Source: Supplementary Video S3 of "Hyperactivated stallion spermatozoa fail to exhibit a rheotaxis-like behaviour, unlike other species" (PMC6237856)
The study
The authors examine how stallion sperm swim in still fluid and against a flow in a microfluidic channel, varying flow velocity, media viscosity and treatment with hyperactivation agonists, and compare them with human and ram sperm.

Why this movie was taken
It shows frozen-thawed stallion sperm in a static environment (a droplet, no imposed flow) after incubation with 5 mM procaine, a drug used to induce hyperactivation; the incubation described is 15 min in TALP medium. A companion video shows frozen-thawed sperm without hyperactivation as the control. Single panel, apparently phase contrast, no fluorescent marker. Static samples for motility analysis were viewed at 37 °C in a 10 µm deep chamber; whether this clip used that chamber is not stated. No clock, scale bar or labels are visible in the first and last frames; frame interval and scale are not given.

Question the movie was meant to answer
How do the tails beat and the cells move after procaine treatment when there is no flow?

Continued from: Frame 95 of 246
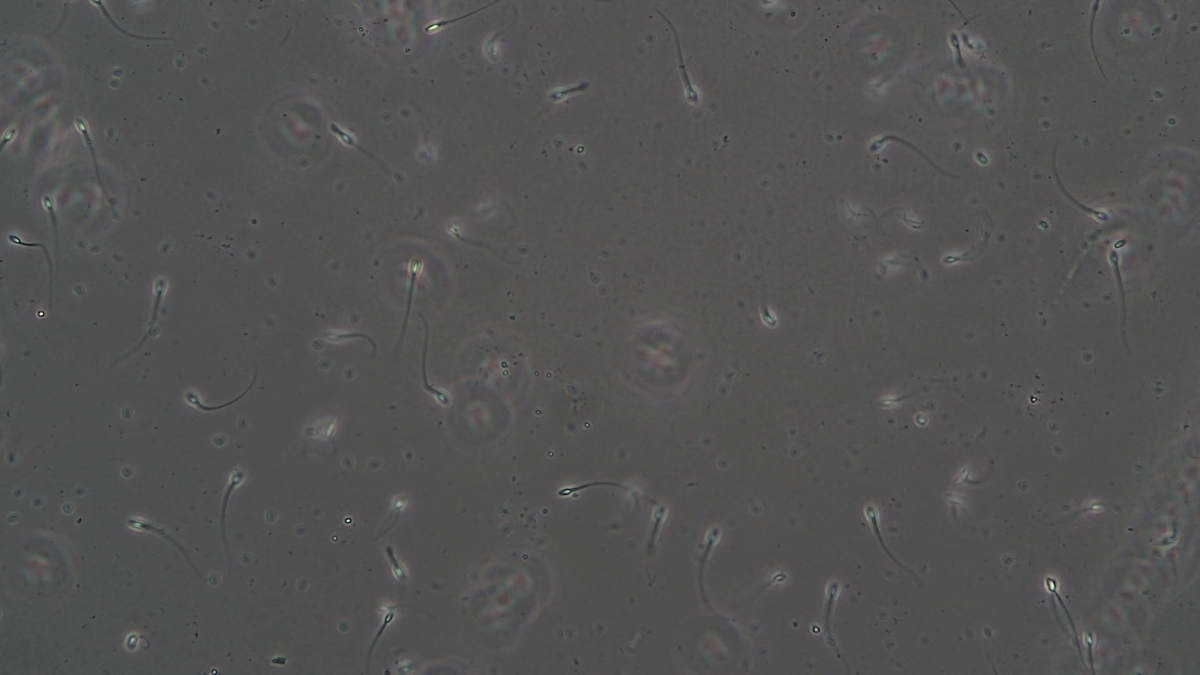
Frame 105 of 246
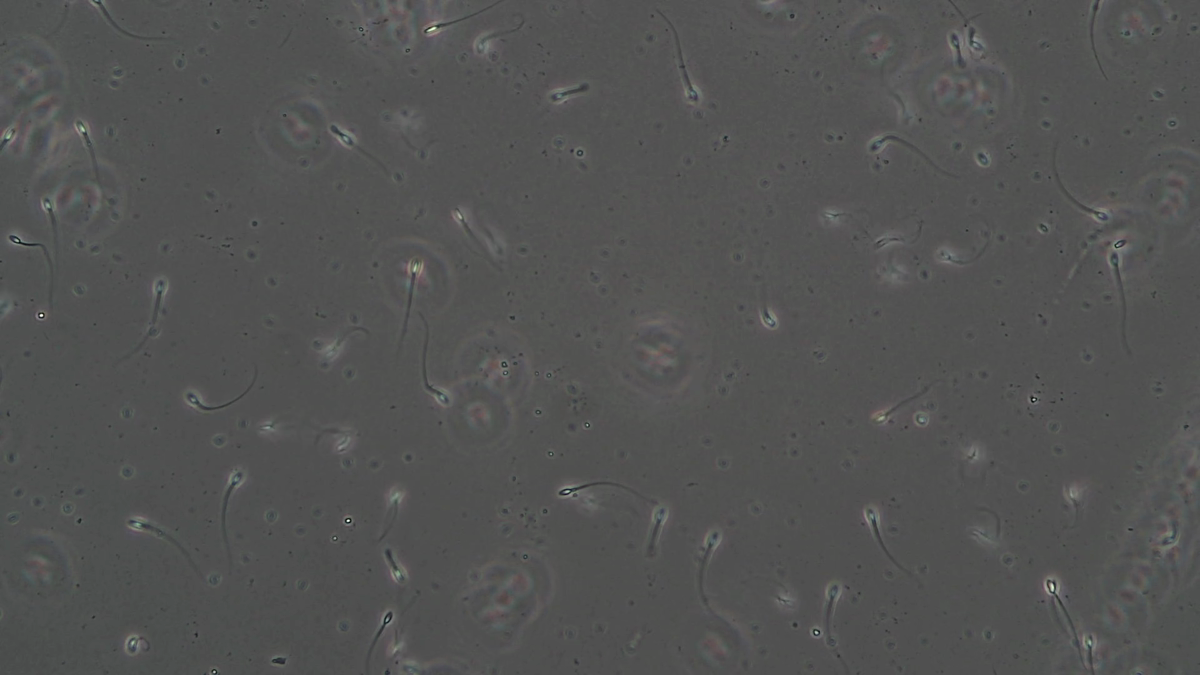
The active sperm now show that a turning bias can persist over many beats. In the lower right group, the outer sperm wobbles but continues in the same sense as before, going from crosswise to nearly head-up while its head moves only one or two head lengths. With no neighbour touching it, the bias most likely lies in its own flagellum, such as uneven dynein-driven sliding on the two sides of the axoneme.

Its two neighbours show that thrust persists alongside turning. They begin almost overlapping, then the lower one swims away with its tail flexing deeply, opening a gap of about seven head lengths. The remaining overlapped pair left of centre also parts widely, so that contact was transient too. In the upper right group, two cells briefly line up and overlap before separating again.

The lone sperm's tail keeps alternating between blurred and extended as it goes on advancing by one to two head lengths with almost no change of heading. Its beat is slow to carry it, but it gives more directed travel than the looping cells achieve.

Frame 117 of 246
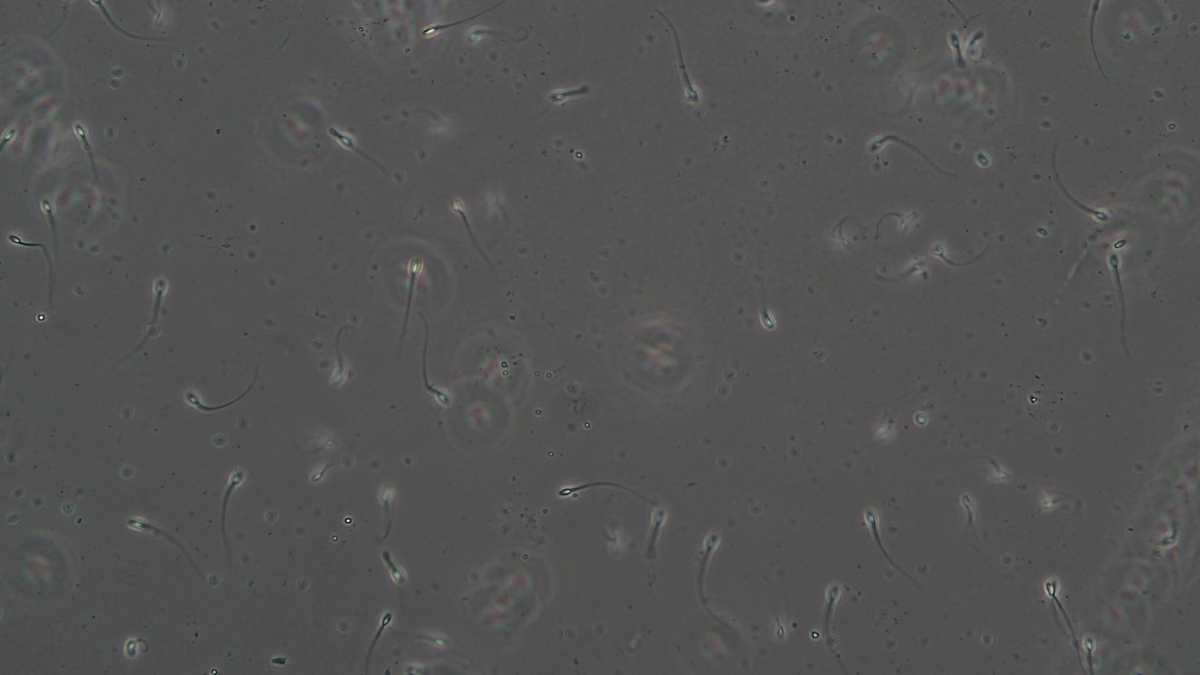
The active sperm are undoing their own travel, because a persistent turn brings each one back toward where it came from. In the lower right group, the cell that had just swum away rotates through nearly half a turn, from head-down through crosswise to head-up, then moves back by about three head lengths, roughly halving the gap to its inner neighbour. The outer sperm turns in the opposite sense, from head-up to nearly crosswise, and so keeps its bias. Thrust without a stable heading therefore gives curved, local paths and little net progress.

The pair left of centre that had separated also closes to about two head lengths, so renewed approach need not mean attraction. In the upper right group, the lowest cell swings crosswise and drives its head up to a sperm with a smoothly arced tail. That sperm moves about half a head length and turns slightly, but it was already creeping head-first at this pace before its neighbour came, and since the start it has turned through a little over half a circle. It is therefore a slow swimmer on a tight loop: its tail keeps one mean curve, and small bends on top of that curve would drive the head round.

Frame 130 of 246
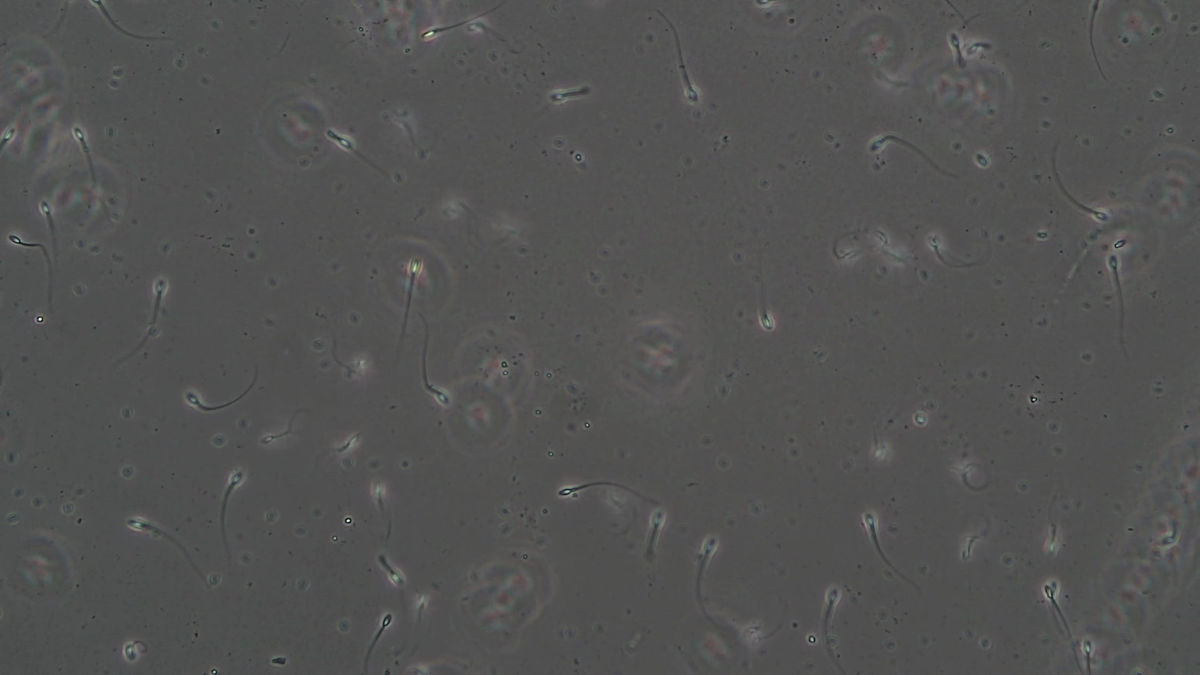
The active sperm can hold a turning bias through a whole rotation, so swimming becomes a tight local loop. In the lower right group, the outer sperm goes from nearly crosswise to head-down, continuing in its earlier sense and completing a full turn since it last pointed down near frame 75, its second since the start. Its lower inner neighbour turns the opposite way, from head-up through crosswise to head-down. The two nearly meet head to head, then end side by side about seven head lengths apart. Each was already turning in its own sense before the encounter, so an asymmetric beat explains this better than contact. The upper sperm also reverses its heading as its tail curls into a hook, a deep bend typical of hyperactivation.

Left of centre, the sperm beside the two motionless long-tailed cells turns nearly a quarter more. In the upper right group, the lowest cell leaves the arced sperm, which keeps creeping head-first and turning in its own sense by about 30 degrees. A flagellum with a constant bend and only small beats would circle slowly like this, so it is working weakly rather than inactive.

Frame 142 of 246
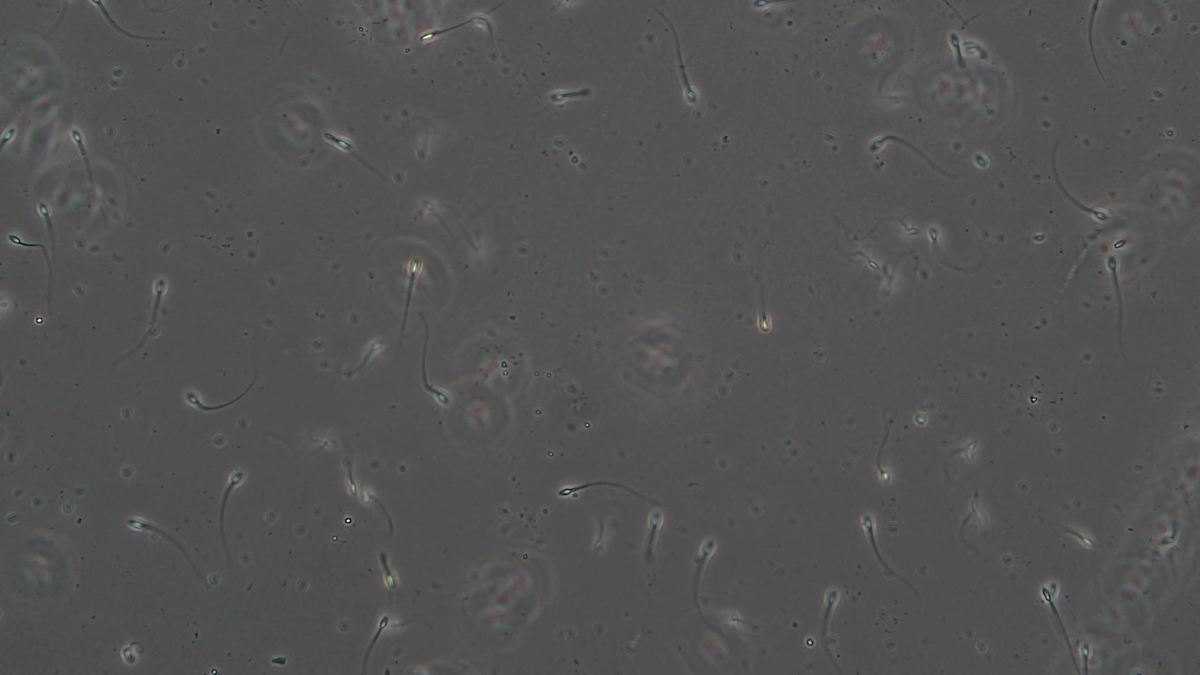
The active sperm bring themselves together by turning and thrusting at once. Left of centre, one cell wobbles, then rotates from obliquely head-up through crosswise to head-down and drives about two or three head lengths, ending head to head with the weakly beating sperm below it, which itself creeps head-first by about one head length. Most of that turn comes before contact, so the flagellum itself is the likely cause. Just above, the sperm beside the two motionless long-tailed cells turns the other way by less than a quarter turn, more gradually, as its hooked tail opens into a shallow wave. Opposite turns so close together again argue for individual beat asymmetry.

In the lower right group, the outer sperm goes from head-down to nearly crosswise with little travel, carrying on into another loop in the same sense. The lone sperm advances about two head lengths head-first, keeping up its slow progress. Near the centre bottom, the active neighbour comes round its loop and crosses the inactive sperm's distal tail again. The same cell crossed it about 80 frames earlier, so it has completed a circuit, and the still tail keeps its arc.

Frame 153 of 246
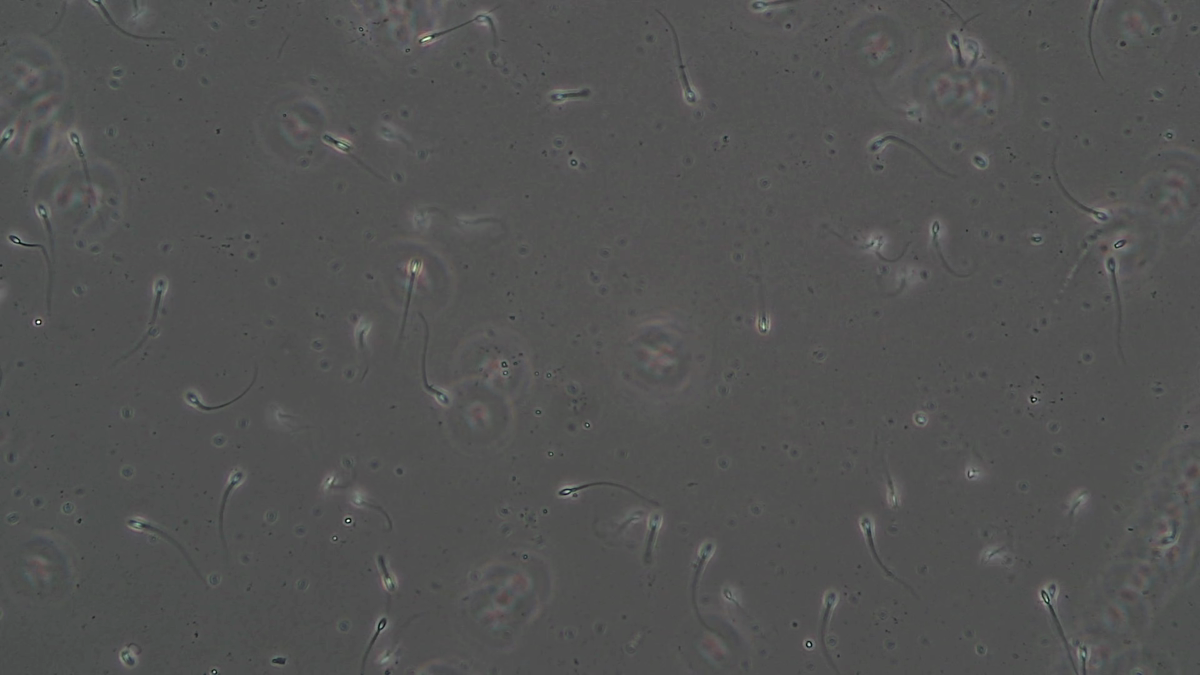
The active sperm repeat their loops, so each cell's turning bias survives many beats. In the lower right group, the upper and lower inner sperm both rotate from head-up through crosswise to about head-down, each trailing a curved tail, and the lower one then continues toward crosswise. The outer sperm turns the opposite way through about a quarter turn, from obliquely head-down to head-up, and advances two or three head lengths. Its sense matches its previous loop, and its neighbours' opposite rotation rules out one shared swirl. A fixed asymmetry within each flagellum, or which flat face each cell presents, could set the direction.

The lone sperm advances another one or two head lengths with its heading nearly constant, so weak progressive swimming persists beside the looping cells. Left of centre, the head-to-head pair pulls slightly apart, again without sign of adhesion. The sperm beside the two motionless long-tailed cells turns a little more as it moves head-first.

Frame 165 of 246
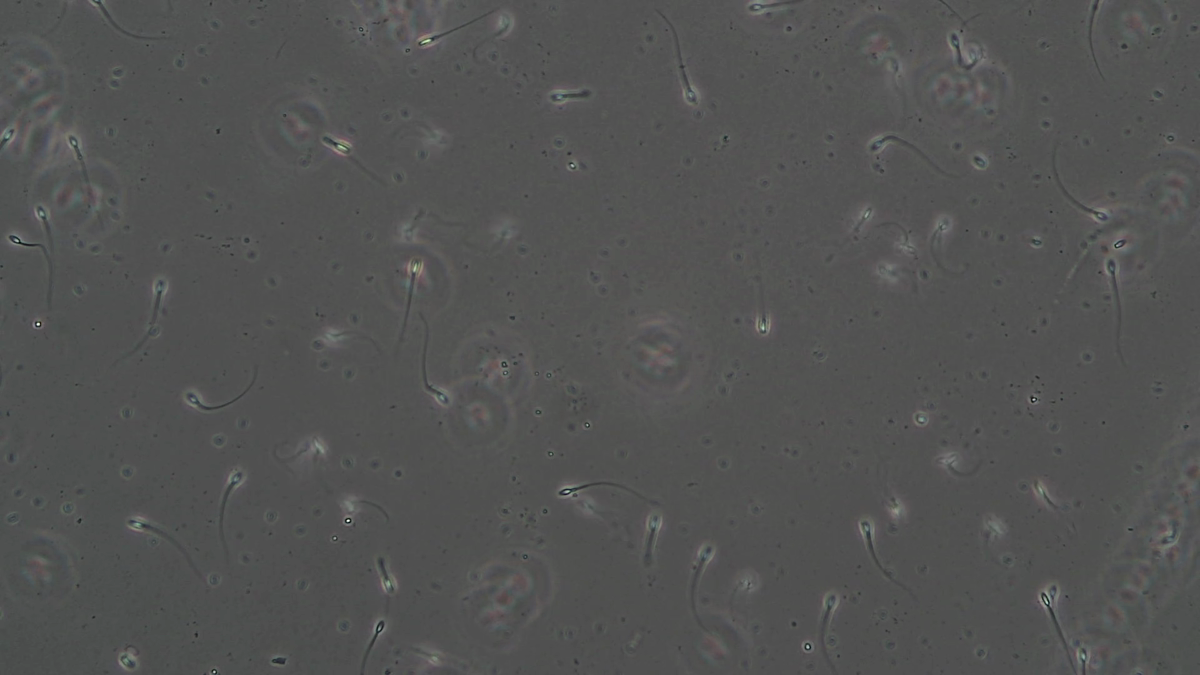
The active sperm keep their individual turning senses, but differ in how fast each beat adds up to rotation. In the lower right group, the outer sperm wobbles while its heading swings about a quarter turn, from obliquely head-up on one side to the other, continuing its earlier sense. The upper inner sperm turns the opposite way, from head-down to crosswise, and its tail ends in a deep curl. The lower inner one turns the same way as the upper and faster, from head-down through crosswise to head-up, nearly half a turn, while staying close to the same place. Quick head swings ride on this turn, so single strokes can look like rocking although the bias accumulates. A faster turn over the same number of frames suggests a more one-sided bend.

Left of centre, the sperm beside the two motionless long-tailed cells turns roughly a quarter, from head-up to crosswise. The former head-to-head pair is now further apart, while a third cell has swum in and apparently overlaps one of them. In the upper right group, two overlapping cells separate again. Such repeated brief meetings fit locally looping paths better than adhesion.

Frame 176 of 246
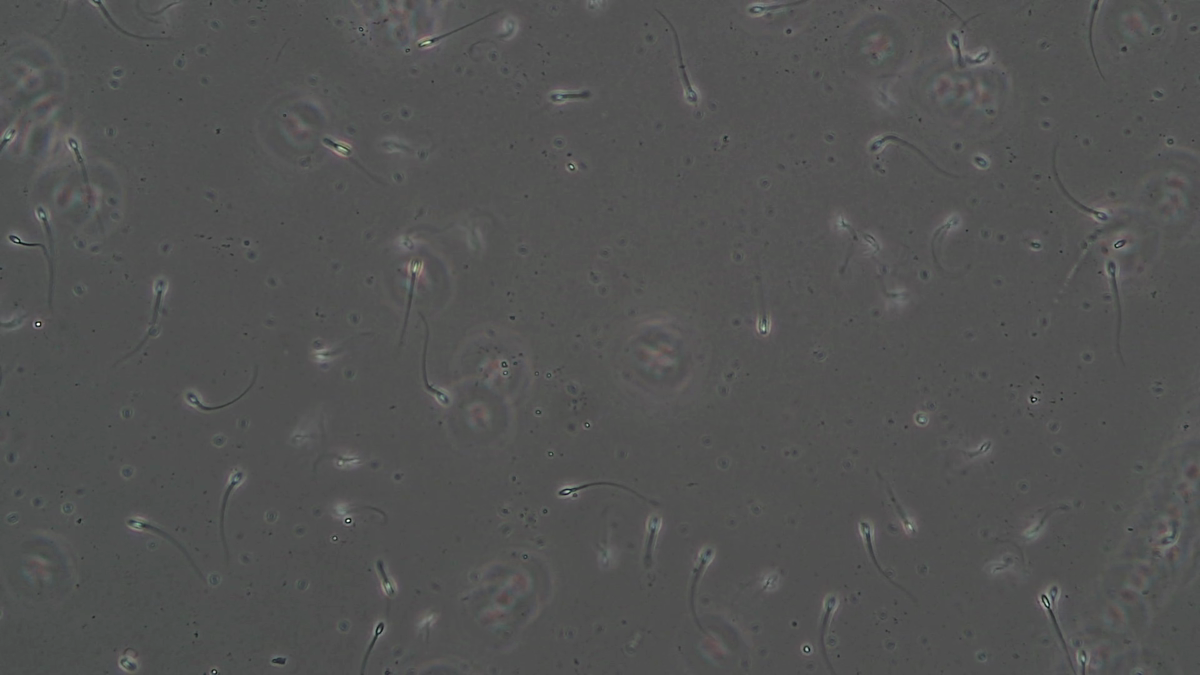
The active sperm keep looping with their own handedness. In the lower right group, the outer sperm turns from obliquely head-up through crosswise to obliquely head-down, the same sense as its previous loops, and moves about two head lengths. The lower inner sperm turns the opposite way, from roughly head-up through crosswise to head-down. The upper inner sperm shares that sense but is slower, passing from crosswise through head-up to obliquely head-up on the other side as its deep tail curl opens, a sign that its flagellum is still cycling through large bends.

The lone sperm gains one to two head lengths while its heading swings gently in the same sense as the outer cell, so its long arc is a much wider version of the same turning. In the upper right group, one tail arcs deeply before its cell swings across a neighbour, while the lowest cell pulls away. The slow arced sperm moves on by about half a head length without contact, still following the curve of its own tail. Left of centre, the overlapped cells part again.

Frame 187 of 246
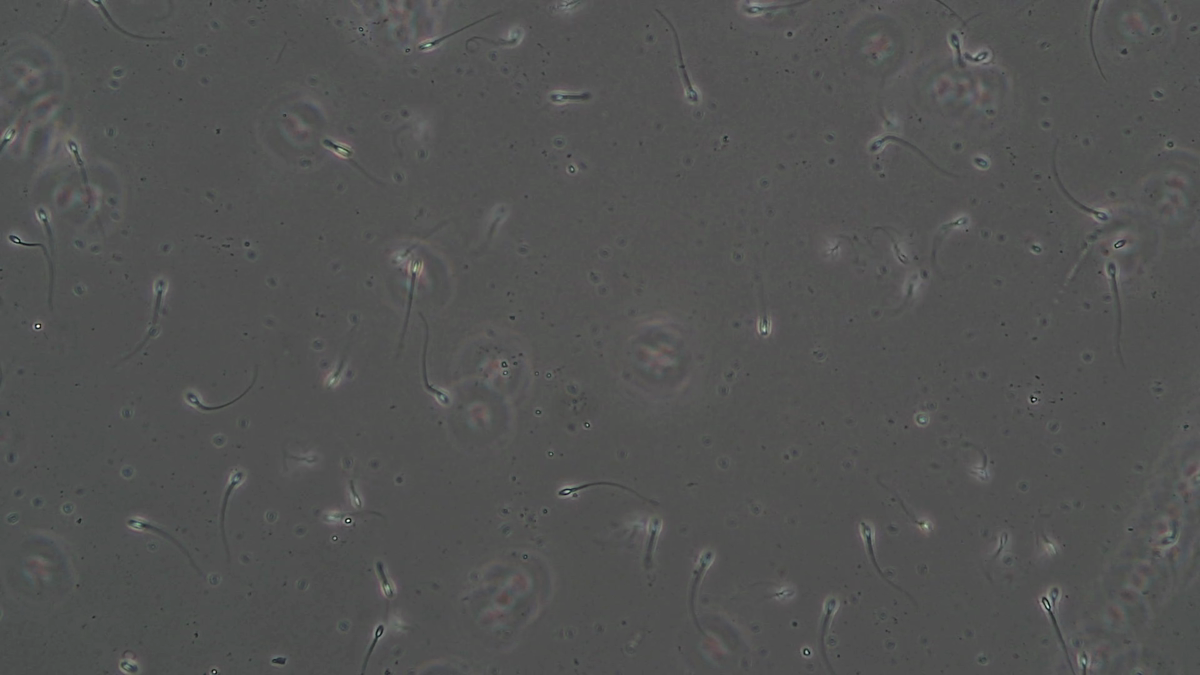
The active sperm keep turning in the senses they had before, so the bias still looks like a property of each flagellum. In the lower right group, the outer sperm carries its loop on from obliquely head-down one way to obliquely head-down the other, while the upper inner one turns oppositely, from crosswise to head-down. Left of centre, the sperm beside the two motionless long-tailed cells also continues its turn, from crosswise to head-down.

Just below it, one cell's heading rocks repeatedly before it ends head-down, close to the weakly beating sperm. That neighbour advances nearly a head length and turns slightly as its tail wavers, continuing the slow curve it has followed since the start, so it is a slow swimmer rather than a tethered cell.

Near the centre bottom, an active cell sweeps its tail into a wide, near-ring curve, then reaches a motionless sperm that holds position. The lone sperm gains one to two head lengths.

The slow arced sperm creeps further and tilts toward crosswise without clear contact, as its steady loop predicts.

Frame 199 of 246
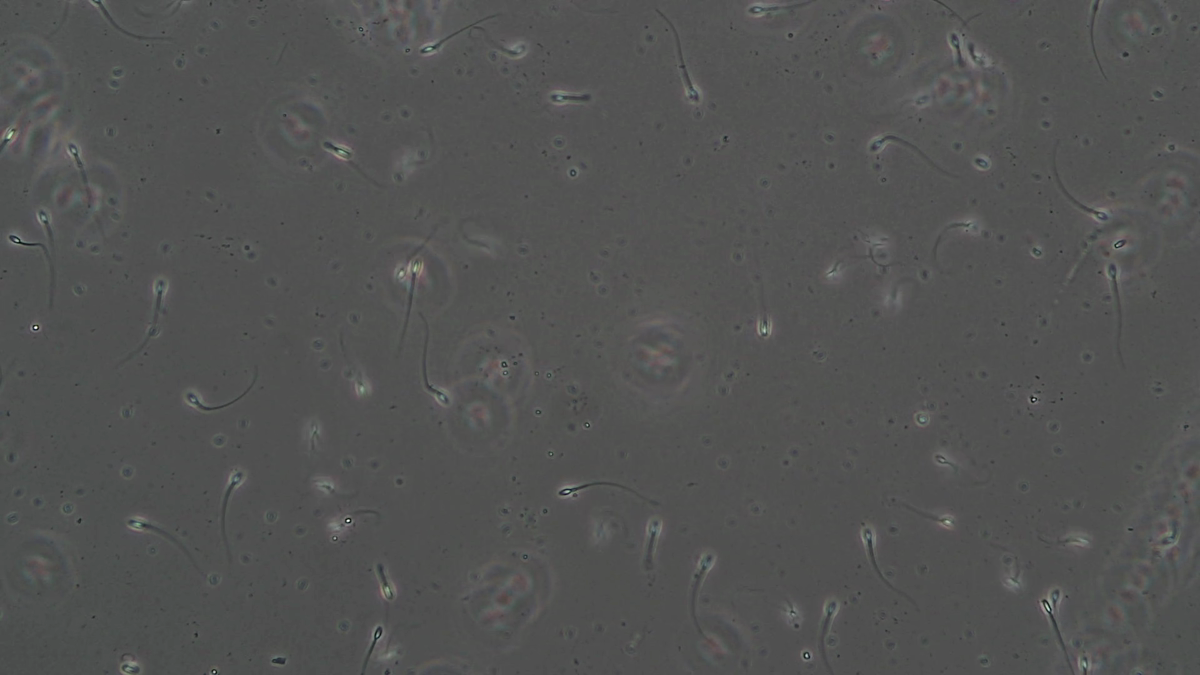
The active sperm keep their turning bias into another stretch of each loop. In the lower right group, the outer sperm swings gradually from obliquely head-down to nearly crosswise, in its earlier sense, while the upper inner one turns the opposite way from head-down to beyond crosswise, its tail passing through a deep hook. Each moves only about two head lengths. The lower inner sperm turns the same way as the upper one through roughly half a turn, from head-up through crosswise to head-down, and descends.

Left of centre, the cell that neared the slow swimmer overlaps it briefly, then parts with its head crosswise. Near the centre bottom, the active cell also leaves the motionless sperm it reached. Neither encounter shows adhesion.

The slow arced sperm moves head-first to nearly crosswise and has now come almost full circle since the start. Through that loop its tail has kept nearly the same curve and turned in one direction, which marks a weak beat on a permanently bent flagellum rather than passive pushing.

